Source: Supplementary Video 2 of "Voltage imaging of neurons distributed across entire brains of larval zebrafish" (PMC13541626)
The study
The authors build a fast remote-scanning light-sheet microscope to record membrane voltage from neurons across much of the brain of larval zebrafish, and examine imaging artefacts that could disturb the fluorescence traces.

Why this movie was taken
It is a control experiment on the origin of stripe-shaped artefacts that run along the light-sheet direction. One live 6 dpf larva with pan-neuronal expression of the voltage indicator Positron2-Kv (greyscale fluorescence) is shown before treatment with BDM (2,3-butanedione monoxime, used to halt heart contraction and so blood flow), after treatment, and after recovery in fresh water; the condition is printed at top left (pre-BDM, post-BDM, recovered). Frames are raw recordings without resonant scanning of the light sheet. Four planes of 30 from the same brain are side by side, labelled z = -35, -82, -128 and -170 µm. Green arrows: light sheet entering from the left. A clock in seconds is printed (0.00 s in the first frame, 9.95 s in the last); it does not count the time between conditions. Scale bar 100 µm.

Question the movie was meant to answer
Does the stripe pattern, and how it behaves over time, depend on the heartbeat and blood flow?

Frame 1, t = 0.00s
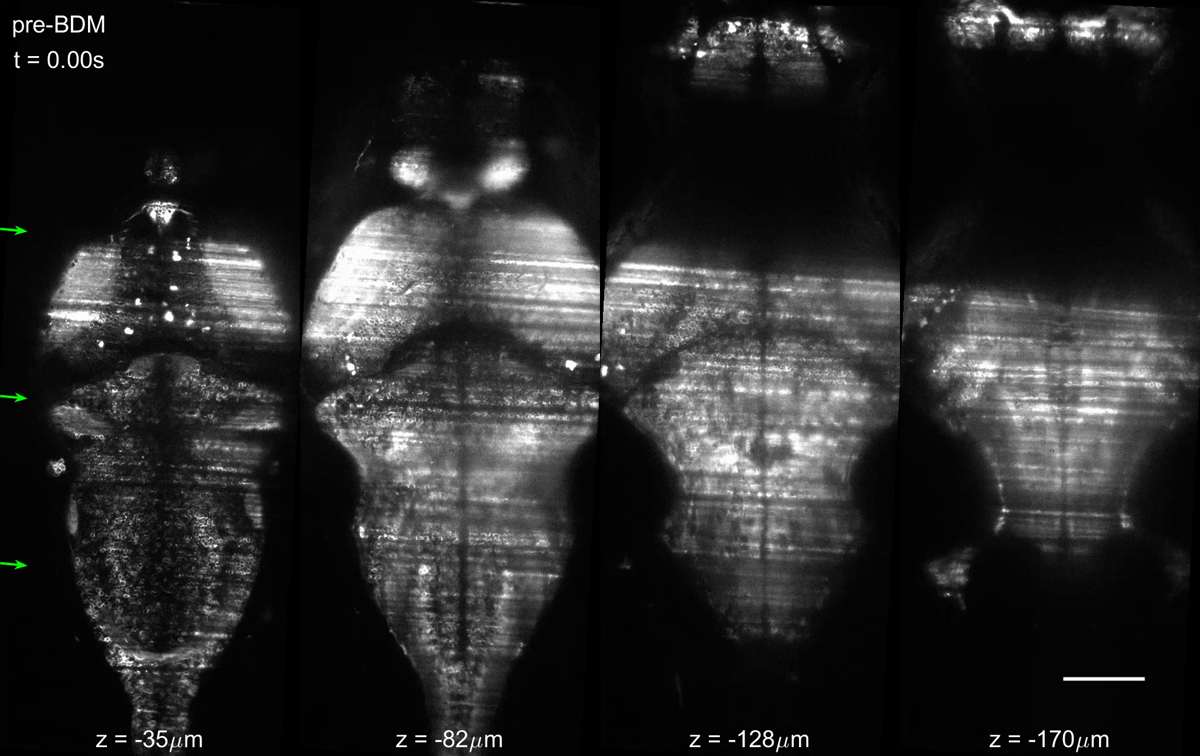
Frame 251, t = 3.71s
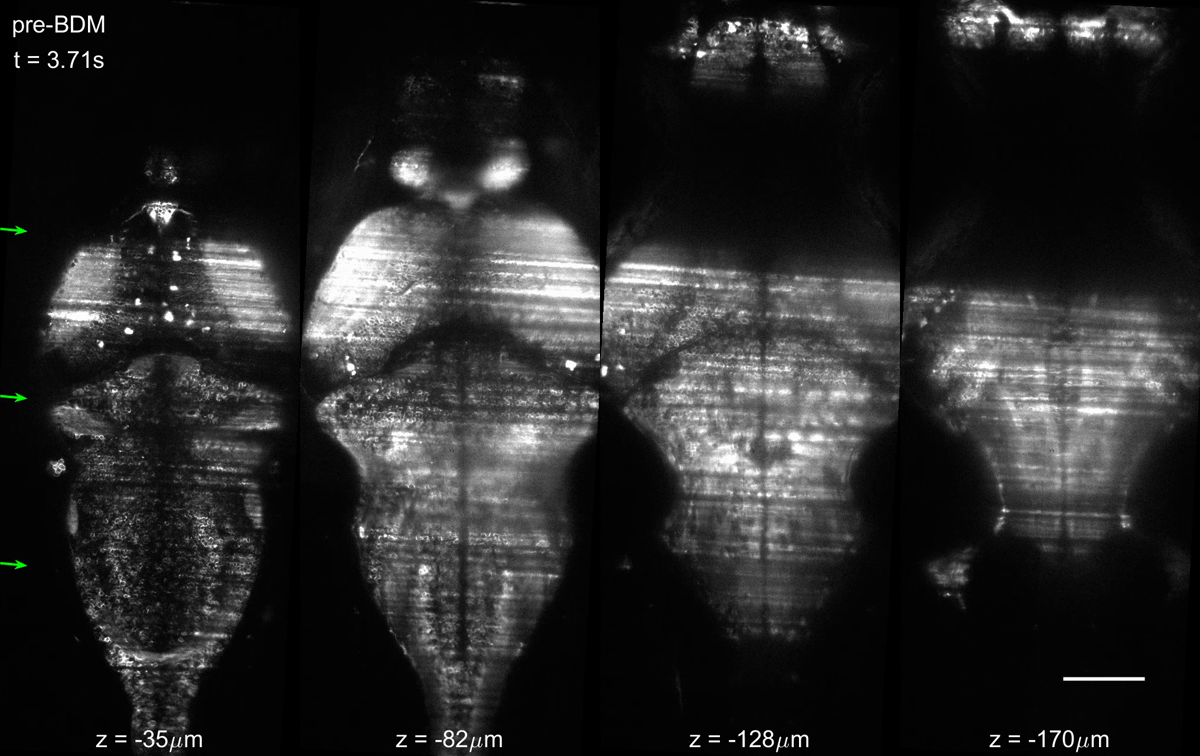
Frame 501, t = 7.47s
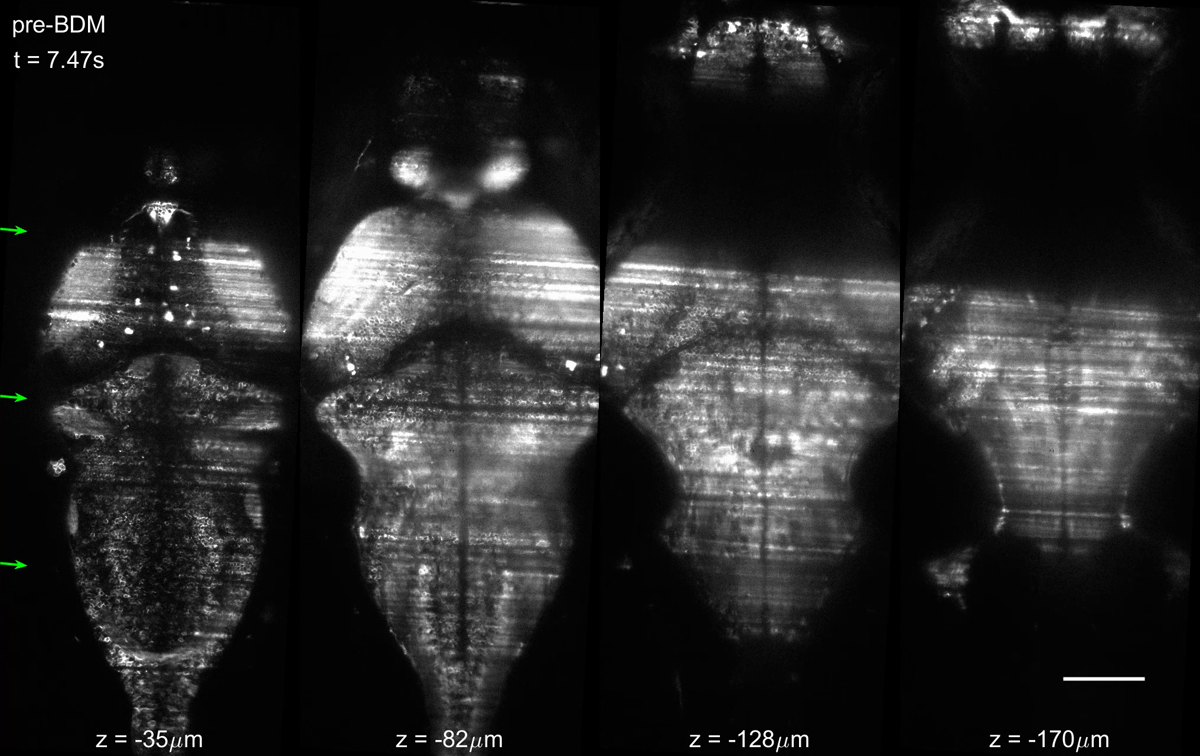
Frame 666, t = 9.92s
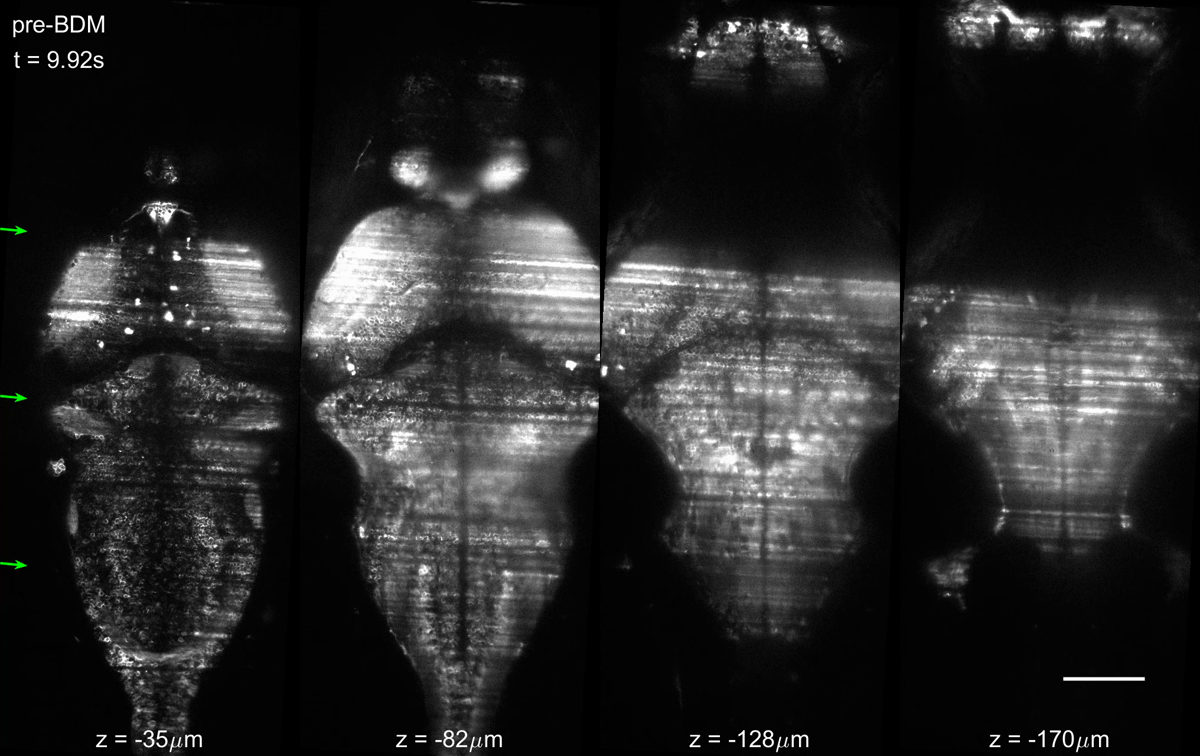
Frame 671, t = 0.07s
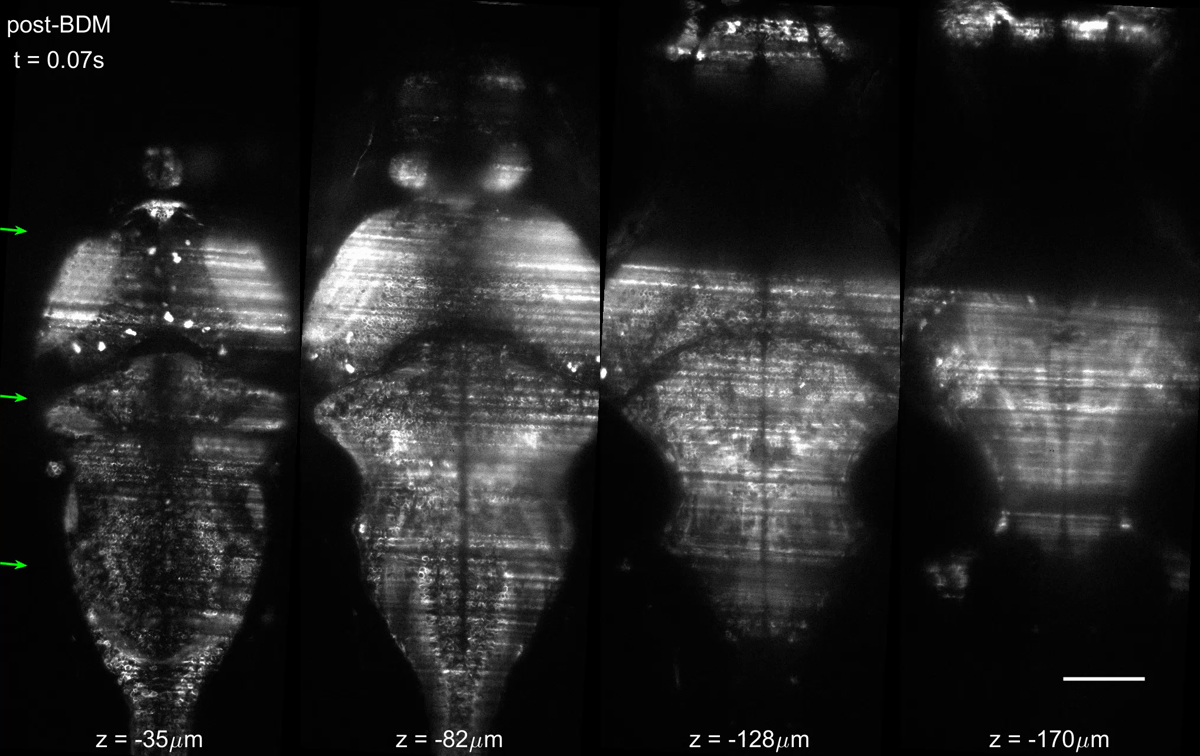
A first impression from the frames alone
The standing stripes, not only their flicker, weaken under BDM and partly return after washout. Seen: the deep plane at -170 µm carries many crisp bands before BDM, looks smoother and hazier under BDM, and carries crisp bands again after recovery. The far tectum at -82 µm likewise has coarse, high-contrast bands before, finer and weaker bands under BDM, and strong bands again in the first recovered frame. My notes treated the fixed pattern as independent of flow and blamed its rearrangement on posture. However, the recovered brain sits close to its BDM position, so posture alone explains the second change less well. Inference: a perfused, distended vessel could act as a stationary cylindrical lens, with moving red cells adding flicker on top. Losing pressure would then remove part of the static pattern too. Other fixed bands, such as the two thin lines at the front lit edge at -128 µm, survive all three conditions, so at most part of the pattern behaves this way.

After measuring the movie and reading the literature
Some standing stripes dip while heart is stopped
In one fish, the fixed light stripes were weaker while the heart was stopped in two of five brain areas measured, but in small patches across three imaged depths the heart-stopped state was lowest no more often than chance, so the movie does not show that blood-filled vessels make the standing stripes.

The question is whether stopping the heart removes only the flicker of light-sheet stripes or also part of the standing pattern. The tests that would settle it, full-stack alignment, a mock solution change and more fish, cannot be run on four planes of one fish.

Flicker behaves as the paper says, falling four- to five-fold under BDM and returning, so the measurement can see a reversible effect.

The standing stripes are mixed. Two of five regions weaken and return: the far tectum at -82 um (0.116, 0.101, 0.121) and the front of the -170 um plane (0.114, 0.091, 0.101), also in the temporal median. Three of five do not; the deep hindbrain and near tectum rise under BDM. In 94 blocks BDM is lowest in 31, exactly the one in three expected by chance, and highest in 23. Larger windows lean towards the claim, with BDM lowest in 40-57 %, but they overlap, and dips like the two named ones occur in 5-10 % of them. The reader saw something real in places; the general statement is not supported.

If vessels caused it, static change should sit where blood flickers. Results divide. Contrast loss in flicker zones beats shifted masks in none of six tests. The amount of pattern change does follow flicker at -128 um, and at -82 um on return when scaled, but not before BDM at -82 um nor clearly at -170 um. The control pair, pre against recovered, with flow in both, shows no such link. This favours some flow-linked part; the correlations are below 0.2.

One dark slit, probably a vessel, loses about half its dark area under BDM and regains it (49, 26.5, 47 px2). The bright band beyond it does not weaken, against a lens there. It is unlabelled and may have shifted out of plane. BDM-induced vessel collapse is known in younger larvae (PMC3419171).

I still prefer rearrangement of a position-sensitive pattern at each solution change, at about 55 %. Landmarks match imperfectly across both changes, stripe profiles differ even between the two flowing conditions, and blur adds to the deep-plane loss. That the shift suffices is inference.

The paper prints the raw images and flicker maps, and shows stationary stripes moving with the fish, but I found no static contrast comparison. Seen: a local, modest dip and return in one fish. Untested: its cause. Static stripe strength should not be compared across a solution change without three-dimensional alignment.

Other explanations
1. A flow-linked static part from standing or slow red cells and their averaged shadows: about 22 %. FOR: the far tectum carries the strongest flicker of five regions (0.027 / 0.004 / 0.039); the flicker-location tests just given. AGAINST: the dip is the same in the 10th, 50th and 90th temporal percentiles, so brief shadows alone do not make it; a vessel always full of cells is not excluded.
2. Distended lumen as a stationary lens (first reader): about 13 %. FOR: same location tests; and 1 of 1 candidate vessel examined, an oblique dark slit in the near tectum at -82 um, is reduced under BDM: dark area 49 / 26.5 / 47 px2, depth 0.40 / 0.31 / 0.39 against null maxima 0.20-0.23. AGAINST: the bright band beyond that slit does not weaken, peak 1.46 / 1.54 / 1.32; slit width is unchanged where visible (4.5 / 4.5 / 4.0 px). The slit has no label and may have partly left the plane: adjoining patches match BDM to recovered at 0.72-0.81 on three sides but 0.43-0.54 on two.
3. Focus or haze: about 10 %. FOR: along-beam texture in the -170 um front dips too, 0.057 / 0.050 / 0.054. AGAINST: in the far tectum it rises, 0.047 / 0.052 / 0.055.
4. Bleaching, scaling or saturation: unlikely.

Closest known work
Nearest: PMC13541626 (source, opened, passages): same movie; moving stripes need flow, stationary ones come from fixed structures. Left over: static contrast across BDM, not reported there.
PMC6158350 (opened, passages): static shadows and red-cell flicker described as separate problems in zebrafish larvae; no heart-stop test of the static part in those passages.
PMC3419171 (opened, passages): 20 mM BDM increases midbrain vessel collapse at about 2 dpf. Differs: younger, hours, no stripe optics. It would make the fading slit ordinary, if that is a vessel.
What is left as new: only an unproven local dip in one fish.

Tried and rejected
Whole-plane contrast; fixed rectangles with fitted tilt (weaker far-tectum loss); block counts (31 of 94 lowest in BDM, chance); same-size window ranks (5 % and 10 %); flicker-zone masks against rolled masks; static change against shifted flicker maps, first with about 20 shifts, then 84-88, with a flow-to-flow control; temporal percentiles; along-beam texture; candidate slit and its downstream band. Two early statements are withdrawn: that 31 v 23 blocks is an excess, and that static change never exceeds shifted flicker maps (with the first 20 shifts, 3 of 6 tests exceeded the largest null). Also dropped: that the slit vanishes; a broken remnant stays.

